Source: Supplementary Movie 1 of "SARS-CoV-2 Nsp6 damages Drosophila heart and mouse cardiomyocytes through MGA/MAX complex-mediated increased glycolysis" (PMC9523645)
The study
The authors express individual SARS-CoV-2 proteins, among them Nsp6, in the Drosophila heart using the heart-specific driver 4XHand-Gal4, and examine heart structure and function in the adult flies.

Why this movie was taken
It is the wild-type control (w1118; the frames are labelled "control") for a companion movie of a fly expressing Nsp6 in the heart. Imaging is by optical coherence tomography (OCT), a label-free method: grey levels show how strongly tissue reflects light, and there is no fluorescent marker. According to the methods, flies were 4-day-old females, briefly anaesthetised with CO2, fixed in petroleum jelly with the dorsal side towards the OCT source, and rested at least 10 min until fully awake; recordings were made at the cardiac chamber in abdominal segment A2. Single panel; no structure is marked in the frames. The movie is described as 15 s long (450 frames). No clock or scale bar is visible in the frames seen.

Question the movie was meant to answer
How does the heart of a control adult fly move over 15 s, in size and in timing?

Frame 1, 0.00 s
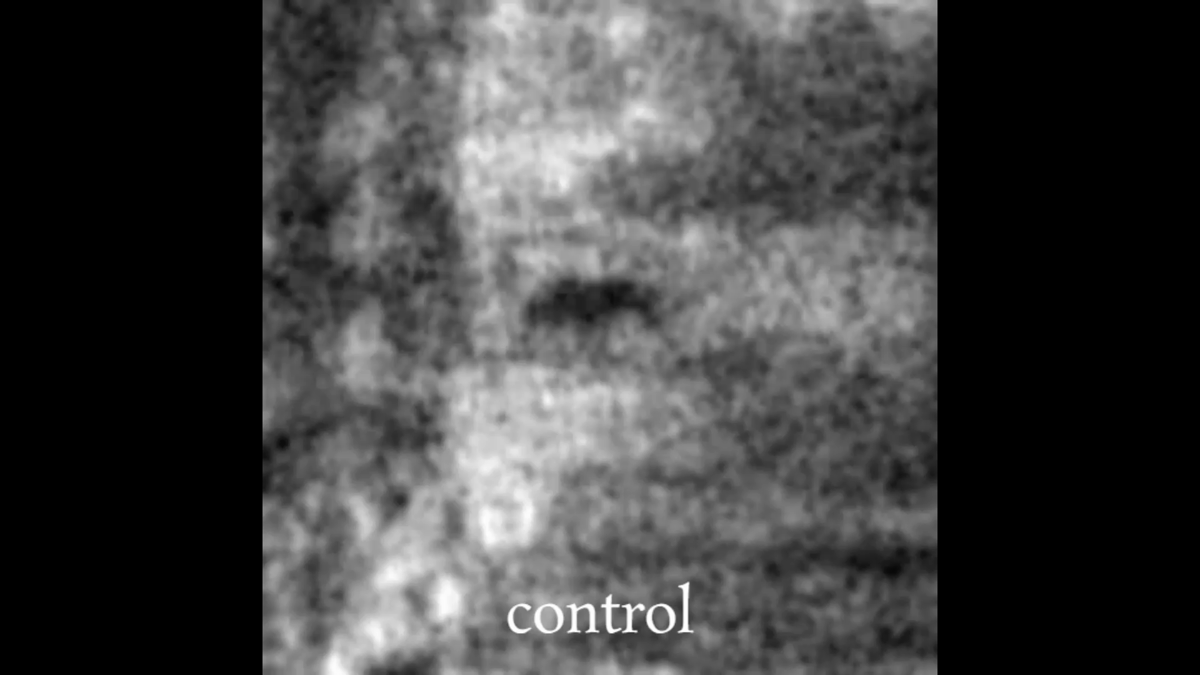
The adult fly heart is a thin muscular tube lying just under the dorsal cuticle of the abdomen, and this recording samples its chamber in segment A2. From other work, the wall is a single layer of paired cardiomyocytes with mainly circumferential myofibrils. Their contraction squeezes the lumen and drives hemolymph, usually toward the head though the beat can reverse. Relaxation, helped by elastic recoil and the pull of alary muscles, reopens the tube, and hemolymph enters through valved ostia. The beat is myogenic: ion currents and calcium cycling within the muscle set its rhythm, and neural input adjusts it.

Hemolymph scatters little light, so the sharply bounded dark space among brighter tissue is most likely the heart lumen. It is partly open now, slightly arched, and probably longer from the cuticle inward than from side to side, with tissue bulging into one side wall. The thin muscle wall cannot be separated from the surrounding fat body, pericardial cells and other tissue, which are probably the source of the brighter signal.

A single frame cannot say whether this is systole, diastole or a moment between. Later frames must show how far the lumen widens and narrows, and how regularly, giving the normal baseline for hearts expressing Nsp6.

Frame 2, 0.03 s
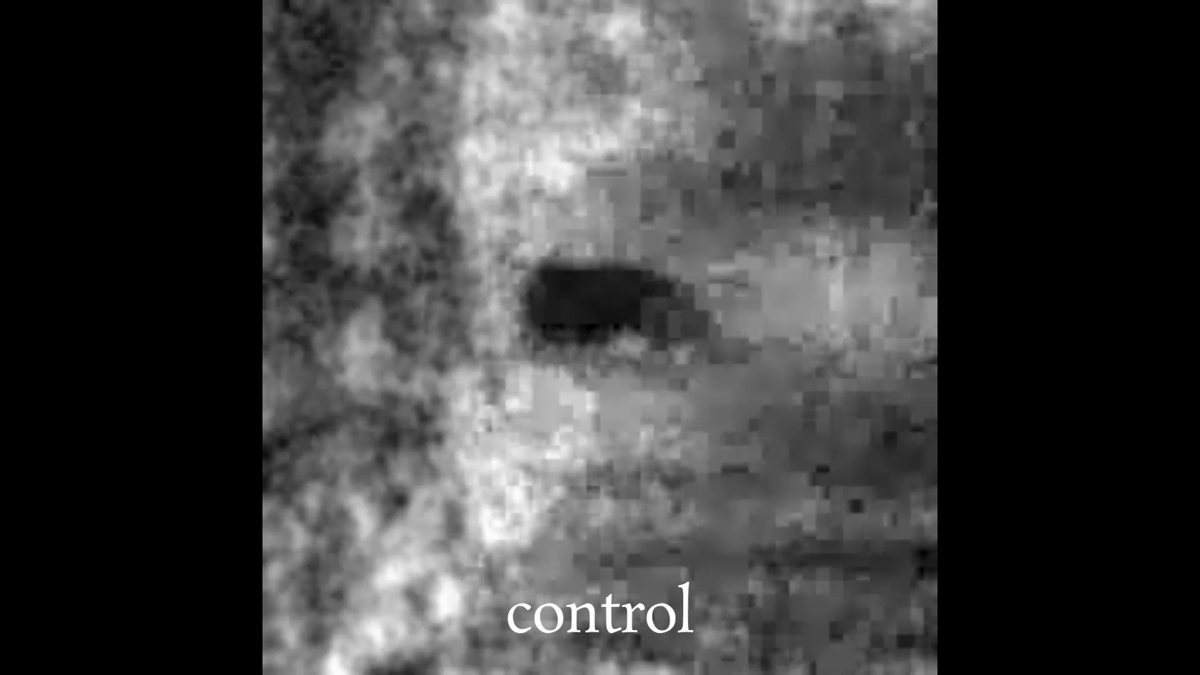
The heart is relaxing and filling: within one frame interval, about 33 ms, the lumen in section grows to more than twice its area. Both side walls move apart, the concave one further, so the inward bulge largely flattens out. The end nearest the cuticle stays almost in place while the deep end extends further inward. Much of the surrounding tissue holds its position, so this is the chamber widening, not the whole fly shifting. That supports reading the dark space as the heart lumen and places the first frame in a narrower phase, either systole or an opening already under way.

Underneath, cardiomyocytes are probably clearing calcium, largely through SERCA into the sarcoplasmic reticulum. As cross-bridges release, elastic recoil and alary-muscle tension can pull the wall outward, drawing in hemolymph. Such rapid widening suggests little resistance to relaxation. Compression blocks blur the deep end, so its exact limit is uncertain, and one expansion does not yet show whether filling is complete or the beat regular.

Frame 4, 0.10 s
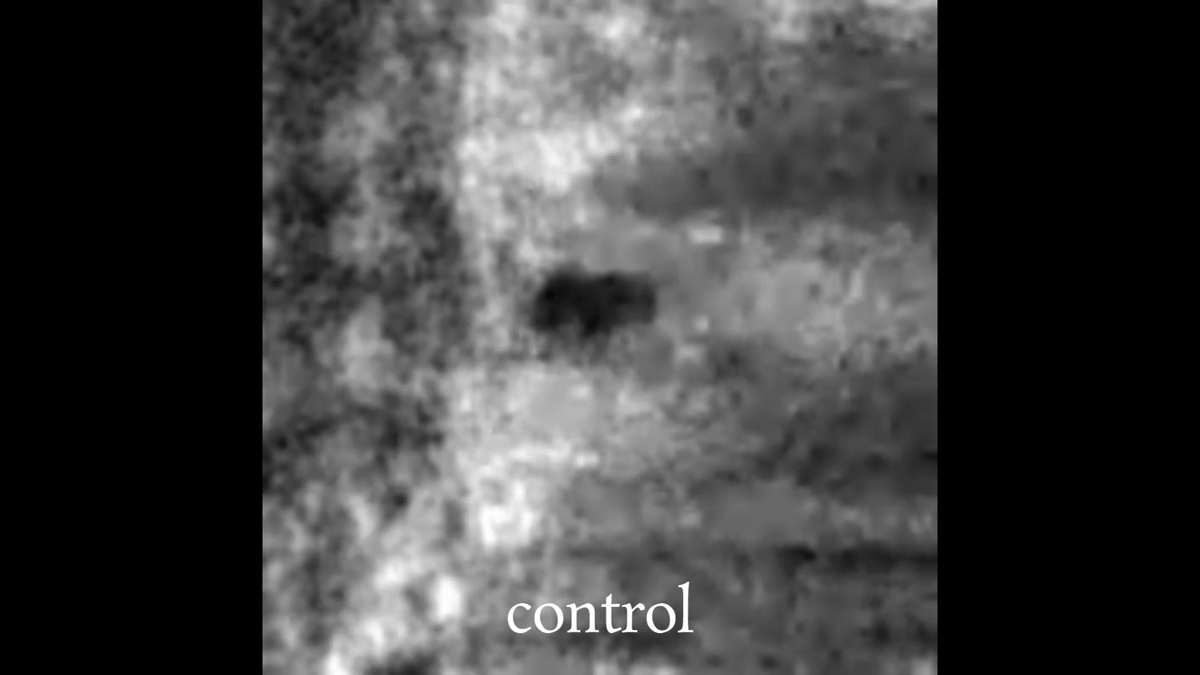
The heart has turned from filling to emptying: by 0.10 s the lumen in section has lost nearly half its area. Most of the loss comes from the deep end, which draws back toward the cuticle and leaves its place to grey tissue. The side walls hold apart for one frame and then close in only slightly, and the end nearest the cuticle hardly moves. The steady tissue around the chamber argues against whole-body movement, though a shift of the heart through the imaging plane could add to the change.

Underneath, cardiomyocytes are probably depolarizing again. Calcium entry, amplified by release from the sarcoplasmic reticulum, would let myosin pull on actin in the circumferential myofibrils and squeeze hemolymph along the tube. The lumen remains well open, so this would be early or partial systole.

The deep end is still further inward at 0.07 s, in a clearer image, than in the opening frame, so the extension at 0.03 s was real even if its blurred tip was uncertain. The section therefore narrows first along its depth, perhaps because the ventral wall moves inward before the side walls.

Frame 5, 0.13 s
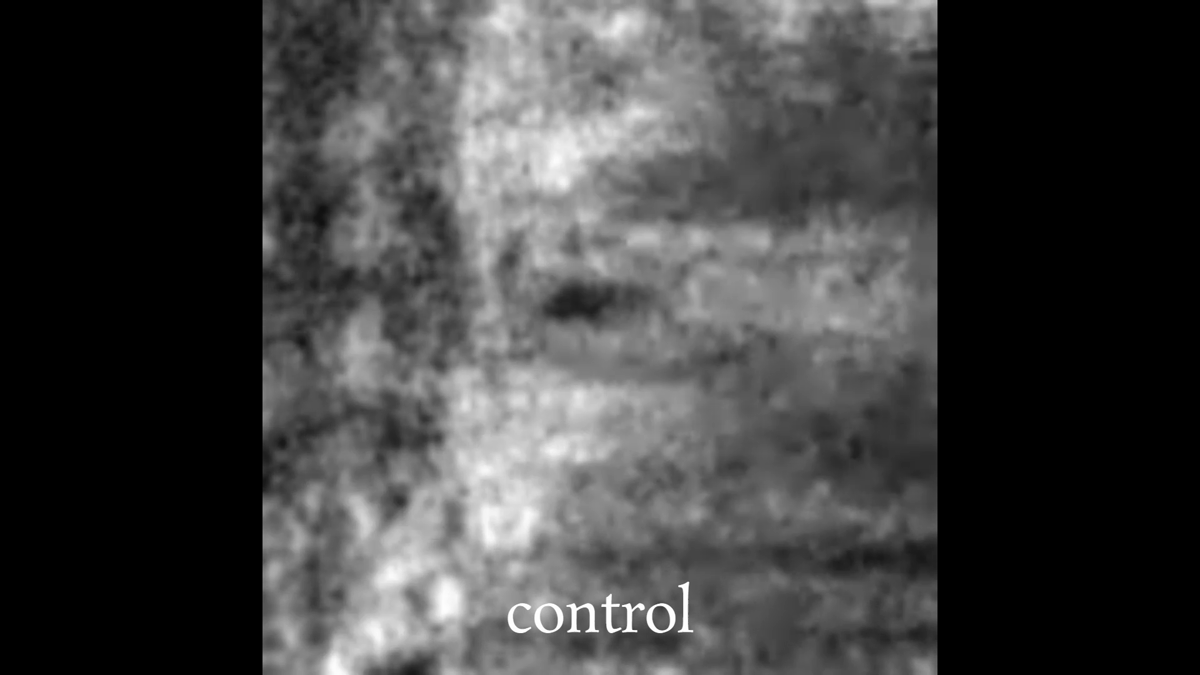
The heart is now clearly in systole: by 0.13 s the chamber, already shortened at 0.10 s, halves its width and becomes a small, tapering slit. Both side walls move inward, and the end nearest the cuticle also draws in. The deep end fades rather than retreating sharply, probably because the walls there nearly meet or moved during the scan. The brightest neighbouring tissue stays put while grey tissue fills the vacated space, so this is the tube constricting, and the 0.10 s reading of early systole holds up.

The whole closure took about 0.1 s from the widest view, with the side walls moving mostly in the last step. Closure from several sides suggests that cardiomyocytes around this section are contracting nearly together, probably through gap-junction coupling and calcium release. As their circumferential myofibrils shorten, the wall should thicken inward and push hemolymph along the tube. A remnant of lumen remains, so either ejection is incomplete or the strongest contraction is still to come. Whether the first frame was the end of the preceding systole, and hence the beat period, needs another cycle.

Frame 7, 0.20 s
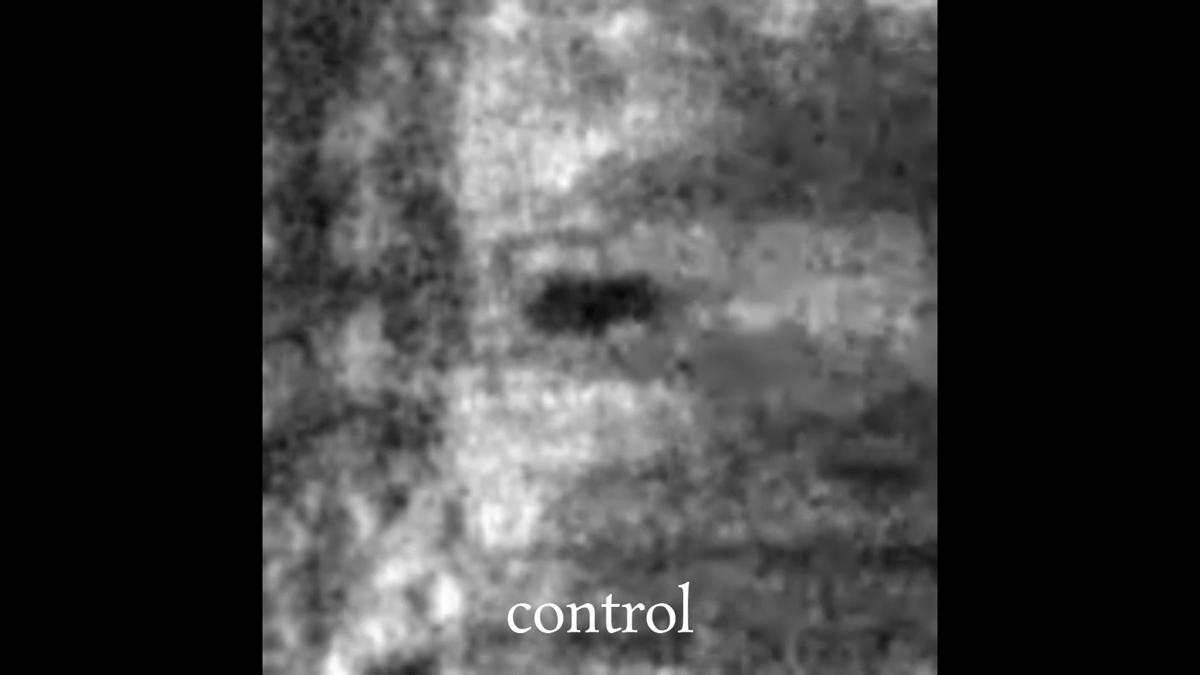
The heart has passed the narrowest point of this beat and is starting to refill. The lumen stays a thin slit from 0.13 through 0.17 s. By 0.20 s its side walls have moved apart, the end nearest the cuticle has moved back outward and the deep end has extended by a similar amount, while the bright tissue alongside stays put, so this is again the tube widening. The lumen never disappears in these frames, so ejection through this section looks incomplete, though a brief closure between frames could be missed.

Cardiomyocytes probably hold tension for one to two frames, then repolarize and clear calcium, letting elastic recoil and alary-muscle pull reopen the wall and draw in hemolymph.

The chamber now has nearly the size and arched shape of the opening frame, so the first frame was probably also an early reopening. The same phase returns after 0.20 s, a rate near 5 beats per second, though one interval says nothing about regularity.

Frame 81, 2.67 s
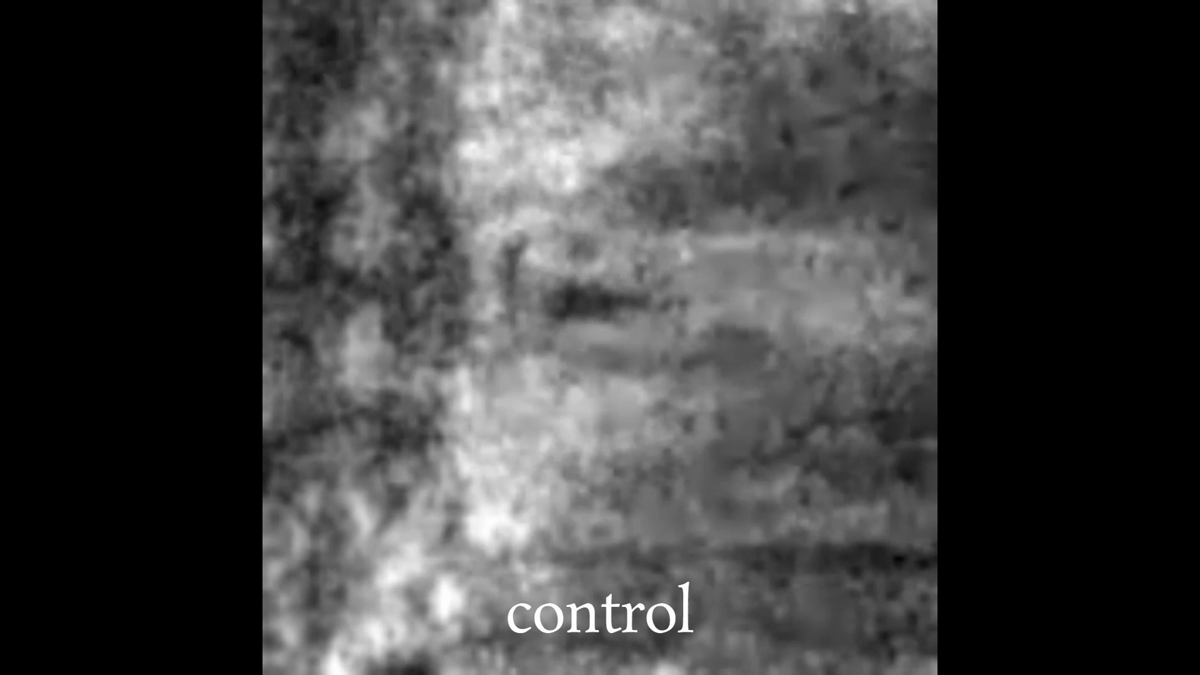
The heart has beaten steadily for thirteen openings since 0.20 s and is again entering systole as a thin slit, in the same place and over a similar range of widths. Successive openings peak about 0.20 s apart, varying only between 0.17 and 0.23 s, so the rate is 5 beats per second with little change in size. In the latest beat the lumen narrows until 2.54 s, springs wide open within one frame, is widest at 2.61 s, then collapses by 2.67 s. From other work, a normal adult fly heart imaged by OCT beats about 4 to 6 times per second [PMC6447591], so this rate is ordinary.

The narrow phase spans about three frames, so cardiomyocytes probably hold tension for up to half the cycle, with SERCA clearing calcium before recoil reopens the wall. At 2.54 s only a faint trace of lumen remains, so ejection here is probably nearly complete.

A narrow dark gap between the chamber and the cuticle appears in systole and vanishes in diastole, perhaps hemolymph-filled space exposed as the dorsal wall pulls inward.

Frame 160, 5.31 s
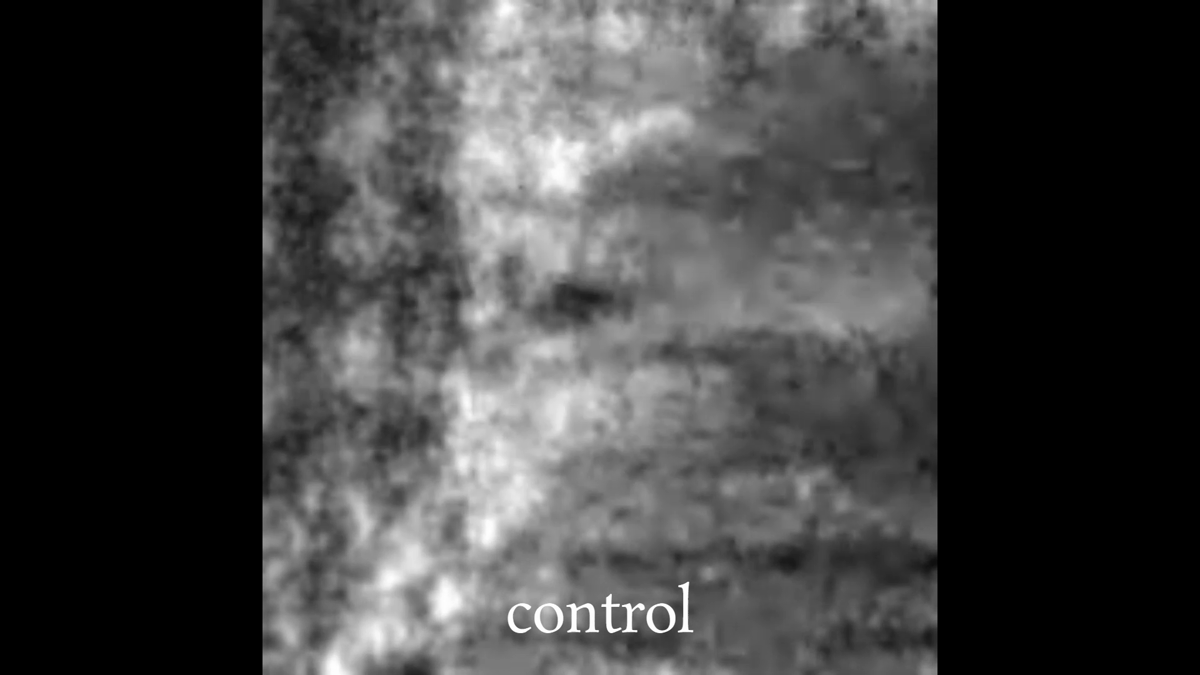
The heart has changed from even beating to smaller beats and then a pause, and is entering systole again. Beats stay near 0.20 s apart and full-sized until about 4.0 s. From 4.2 to 4.8 s the rate holds, but the lumen opens to about two-thirds of its earlier area and almost vanishes between openings. The tissue beside the chamber changes pattern at the same time, so part of this decline may be a shift in the section, not weaker filling.

The chamber then opens by 4.98 s and stays open, slightly arched, until 5.24 s. It narrows at 5.28 s and becomes a short slit by 5.31 s. The two closures are about 0.43 s apart, twice the usual period, so one beat was delayed or skipped. While open it keeps widening slowly, and the concave side flattens just before systole.

During the rest, cardiomyocytes are probably repolarized with low calcium until pacemaker activity triggers the next beat, while hemolymph continues to enter. The last faster widening may be hemolymph pushed in by a neighbouring segment contracting first, or a shift through the imaging plane. In other work on intact flies the heart pauses only occasionally, and then at its end-diastolic diameter [PMC5362267], which fits this open rest. Whether it accompanies a reversal of flow remains unknown.

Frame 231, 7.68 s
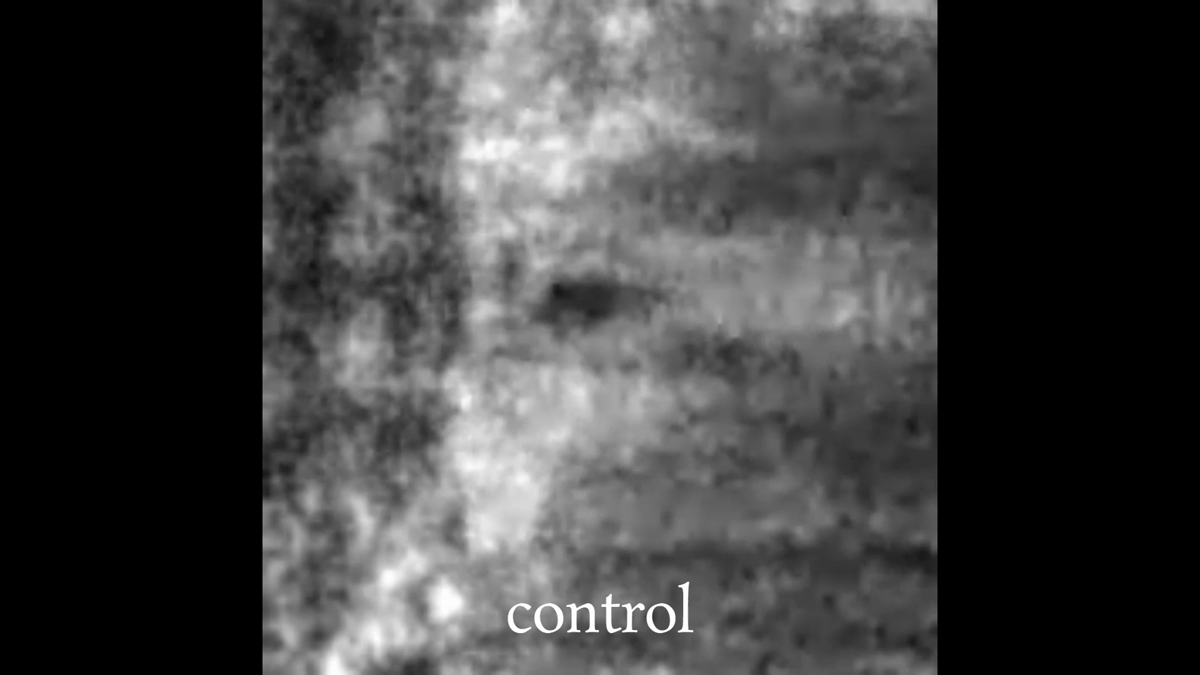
The heart passes through a slow, weak spell after the pause, then rests open again and recovers fast, large beats. From 5.5 to 6.8 s five openings come about 0.30 s apart, near 3.4 per second, and all are smaller than the early beats, several showing only a thin slit at their widest. Between them the lumen disappears. The chamber then opens at about 6.9 s, stays open and widens until 7.15 s, and closes; large openings follow at 7.38 and 7.62 s.

The neighbouring tissue keeps its altered pattern through the weak spell and returns toward its first appearance near 7 s, so an off-centre section probably makes the openings look smaller. It cannot easily explain the longer intervals, which suggest that the cardiomyocytes' pacemaker itself slowed.

In the latest beat the lumen is a slit at 7.48 and 7.52 s, stays wide at 7.58 and 7.62 s, and returns to a slit by 7.68 s. At full opening, tissue indents the concave side. By 7.65 s the indentation is gone and the lumen is shorter and oval; it then collapses within one frame. Early circumferential tension in the cardiomyocytes is probably rounding the slack tube before the main squeeze. The arched, indented shape occurs in quick beats as well as rests, so it does not mark a pause.

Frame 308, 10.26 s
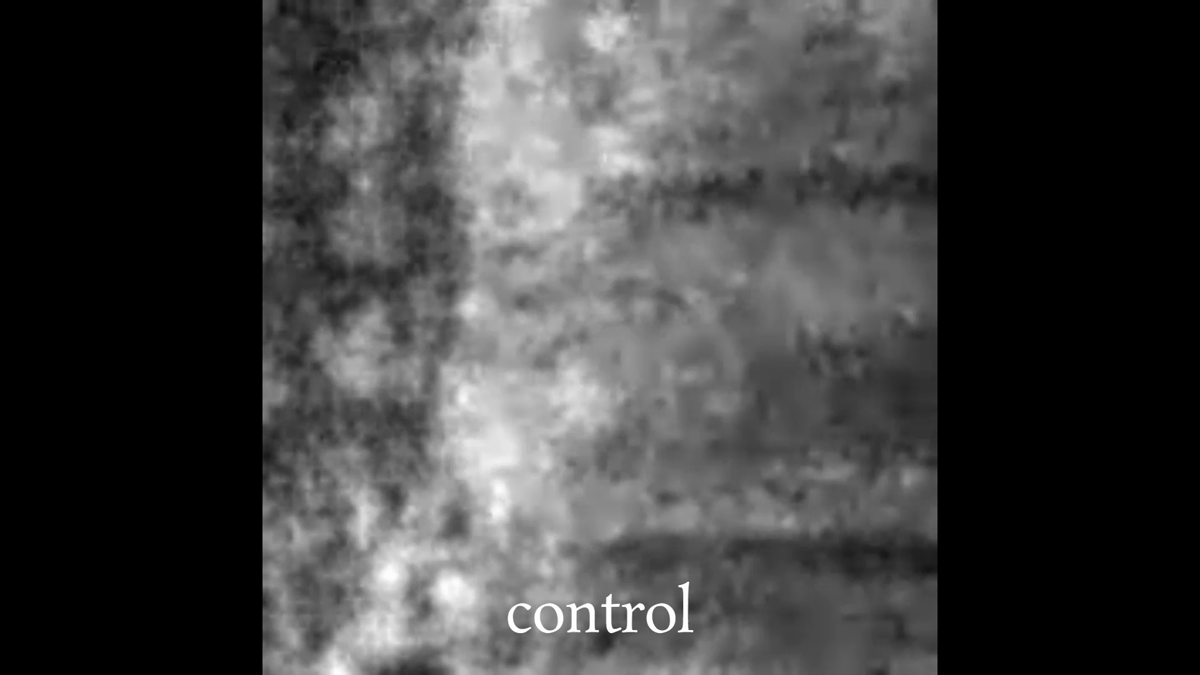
The heart beats fast, rests wide open, and is then lost from this section as the tissue beside it moves. Large openings continue about every 0.20 to 0.23 s until 8.5 s. The chamber then stays open from about 8.65 to 9.03 s, the longest rest so far, and reaches the largest area seen before closing by 9.12 s. It reopens only slightly at 9.42 s, and from 9.5 s to 10.26 s no clear lumen opens, a span of about four usual beats.

The neighbouring tissue starts to slide sideways at about 9.0 s, during this closure, and by 9.25 s has moved about a quarter of the chamber's open width. Ordinary beats do not displace it. Its texture keeps changing to 10.26 s, and the shadows it casts into deeper tissue change with it, while the surface layers stay nearly in place. The awake fly's abdominal muscles have therefore probably carried the chamber partly or wholly out of the imaged section.

A prolonged systole, with calcium staying high and cross-bridges holding the wall shut, would also hide the lumen and cannot be excluded. The long open rest came first; in other work a threatened fly lengthens diastole as it starts to move [PMC13739268], so the rest and the shift may share a nervous cause, which is a guess. The missing openings should not be scored as systole.

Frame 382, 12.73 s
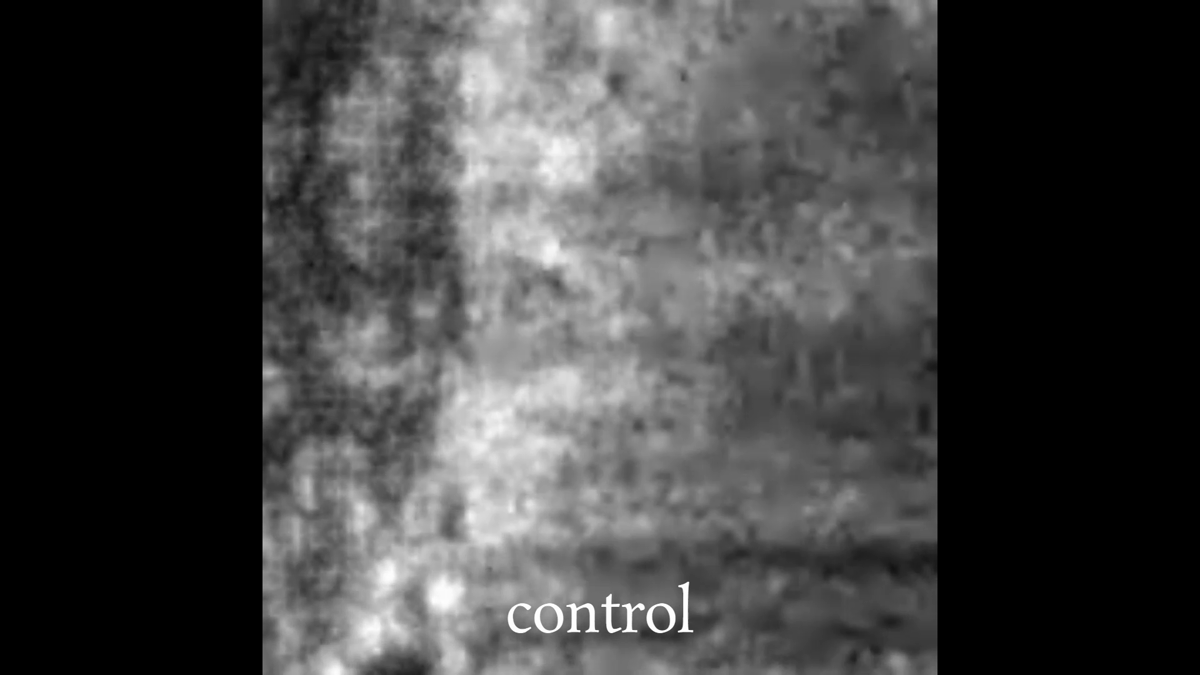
The heart shows no clear opening at this section at any time from 10.26 to 12.73 s, a span that would have held about twelve early beats. Small dark specks come and go near the chamber's old place, mainly from 10.6 to 11.7 s, but none grows into a lumen or repeats at the beat rate. This could be contracted cardiomyocytes holding the tube shut, but the surroundings favour the chamber having moved out of the imaged section. Tissue near where it used to appear differs most from its first appearance, and the dark band alongside, clear at 10.26 s, has faded by about 12 s. That band runs inward from the bright tissue and is probably a shadow cast into depth, so its loss means that different tissue now lies above it. The surface layers largely remain, so probably the awake fly's abdominal muscles have shifted its internal organs or brought a different slice into view.

A small dark gap seen from 12.59 s does not open and close, so it is not a convincing lumen.

These frames cannot distinguish a stopped heart from one beating out of view. A contraction lasting more than two seconds would be very unlike the beats and rests seen before, which makes displacement the likelier reading, but no rhythm can be measured here.

